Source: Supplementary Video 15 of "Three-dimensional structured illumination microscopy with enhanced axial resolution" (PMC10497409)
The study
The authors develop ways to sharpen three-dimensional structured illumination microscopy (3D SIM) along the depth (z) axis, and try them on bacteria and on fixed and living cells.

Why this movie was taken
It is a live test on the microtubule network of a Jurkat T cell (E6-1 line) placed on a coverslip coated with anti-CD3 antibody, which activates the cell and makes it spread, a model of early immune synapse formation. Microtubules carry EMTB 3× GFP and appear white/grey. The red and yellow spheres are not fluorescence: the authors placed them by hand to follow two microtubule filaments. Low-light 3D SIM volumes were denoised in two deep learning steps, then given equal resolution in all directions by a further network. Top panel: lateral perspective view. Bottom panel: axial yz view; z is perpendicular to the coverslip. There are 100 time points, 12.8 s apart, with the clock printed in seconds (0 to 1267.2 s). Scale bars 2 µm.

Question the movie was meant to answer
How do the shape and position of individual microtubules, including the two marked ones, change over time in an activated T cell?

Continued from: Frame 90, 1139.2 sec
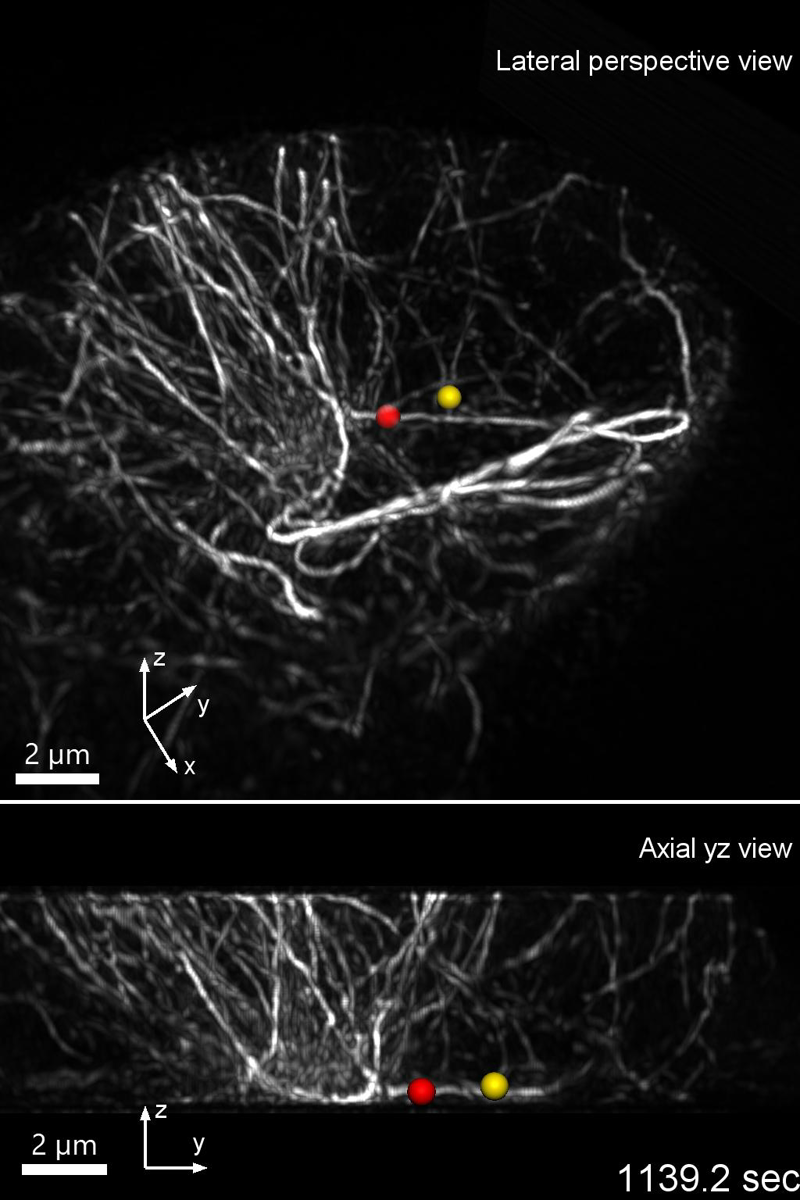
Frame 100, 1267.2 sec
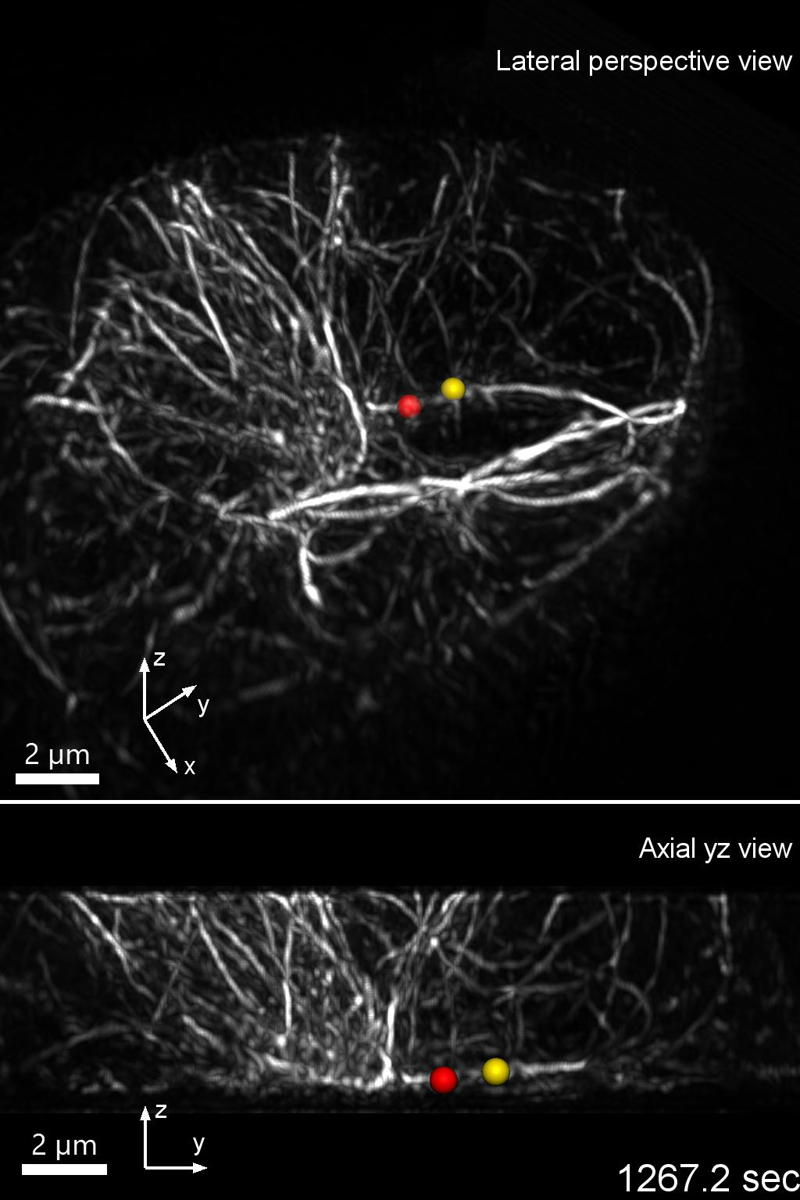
The T cell keeps its two marked filaments close, but the contact-level network around them comes apart. Marker separation along y falls from about 1.7 to 0.7 µm by 1242 s, then recovers to 1.2 µm. Much of this is the red marker shifting about 1.1 µm along its strand and partly back while the strand's near end hardly moves, so it is placement more than filament motion. Yellow dips below red and rises again at the end.

The red-marked strand, continuous at 1139 s, thins after 1203 s and has a gap beside the markers by 1242 s, while its far part bows into an arch. Its earlier strengthening was therefore temporary; compression followed by severing, depolymerisation or unbundling is likely. The curved link from the steep bundle to the inner bundle also dims, leaving that bundle with a nearly blunt end, while its far loop closes tightly.

The broken outer arc swings in to meet this end, its free tip now pointing away, probably pushed by edge retraction. In the companion view the organising centre lifts again, to about 1.2 µm above the lowest strands, so it stays near the contact without settling firmly on it. Overall, local bending, contact and filament loss reshape the network without a steady descent. Which motors drive this remains unresolved.

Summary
Stiff microtubules in this activated T cell form a basket that bends, bundles and loses filaments as the cell settles on anti-CD3. In T cells generally, actin flow, actomyosin and dynein supply such forces; none is labelled here. By 128 s the basket flattened and its margin spread, then it partly recoiled by 192 s and shifted outward again by 282 s. The authors' companion movie of this cell marks the organising centre: it sank about 2.4 µm by 128 s, rose 1.7 µm by 192 s, reached the contact level near 614–627 s and again at 794–883 s, and rebounded each time. From about 435 to 665 s the contact contracted, probably by edge retraction. Long arcs buckled into an S-shaped outer bundle, and an inner loop opened at its tight turn around 640 s. The yellow-marked filament arched over the nucleus and met a fan-side filament at 627 s, then parted from it by 691 s. The outer bundle lost most of its signal at 730 s, regained it at 794–819 s, then separated lastingly from 845 s. The link between the marked filaments disappeared by 781 s. By 1267 s, many strands lay along the contact beneath a steep fan. Drift, bleaching and denoising could contribute, but the unequal movements show real deformation.

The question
The movie answers this partly. Between 0 and 1267 s, the red-marked position sank about 2 µm and the yellow about 2.7 µm, with reversals. Their separation along y stayed near 7.2–8.5 µm until about 448 s, then fell to 5.1 µm (538 s), 3.8 µm (781 s) and about 1.2 µm (1267 s), mostly through inward movement of yellow. The red-marked strand changed from an oblique bundle to a flat, interrupted one. The yellow-marked filament went from climbing the cell's side to a steep arch, then thin strands. Overall shape and direction of movement are clear. However, the hand-placed markers sometimes leave or slide along their filaments (819–858 s, 1242 s), and with bundling and gaps this leaves filament identity, growth and motors uncertain. Lengths use this movie's printed bar; the companion's bar at the same magnification would make them about 16% shorter.

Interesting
1. The outer bundle opened at its sharpest bend, rejoined and opened again (730–845 s), with dim strands bridging the first gap. Strain may promote severing or crosslink loss. I am confident of the gaps, less so of the cause. Katanin or spastin depletion, with labelled tubulin and EB3, could separate severing, sliding and regrowth.

2. The organising centre approached the contact in repeated descents and rebounds, and crossed about 3.5 µm toward the marked filaments between 282 and 883 s while the yellow one moved about 2 µm inward. This fits a fluctuating tug-of-war; simulations of T cells attribute centrosome translocation to imbalanced dynein pulling (PMC7817182). I am fairly sure of the path, less of each step, because the authors placed the centre by its fan of filaments. Labelled centrin or pericentrin, with acute dynein inhibition, would test it.

3. The marked positions approach in bursts, about 25 nm/s around 448–499 s and 20–35 nm/s after 973 s, slower than Jurkat actin flow elsewhere (PMC2912367). Slipping actin flow, dynein pulling or edge retraction may explain this. I am fairly sure of the inward movement but unsure of the forces. Imaging F-actin while acutely inhibiting dynein or myosin II, and tracking fixed beads to subtract drift, would discriminate.

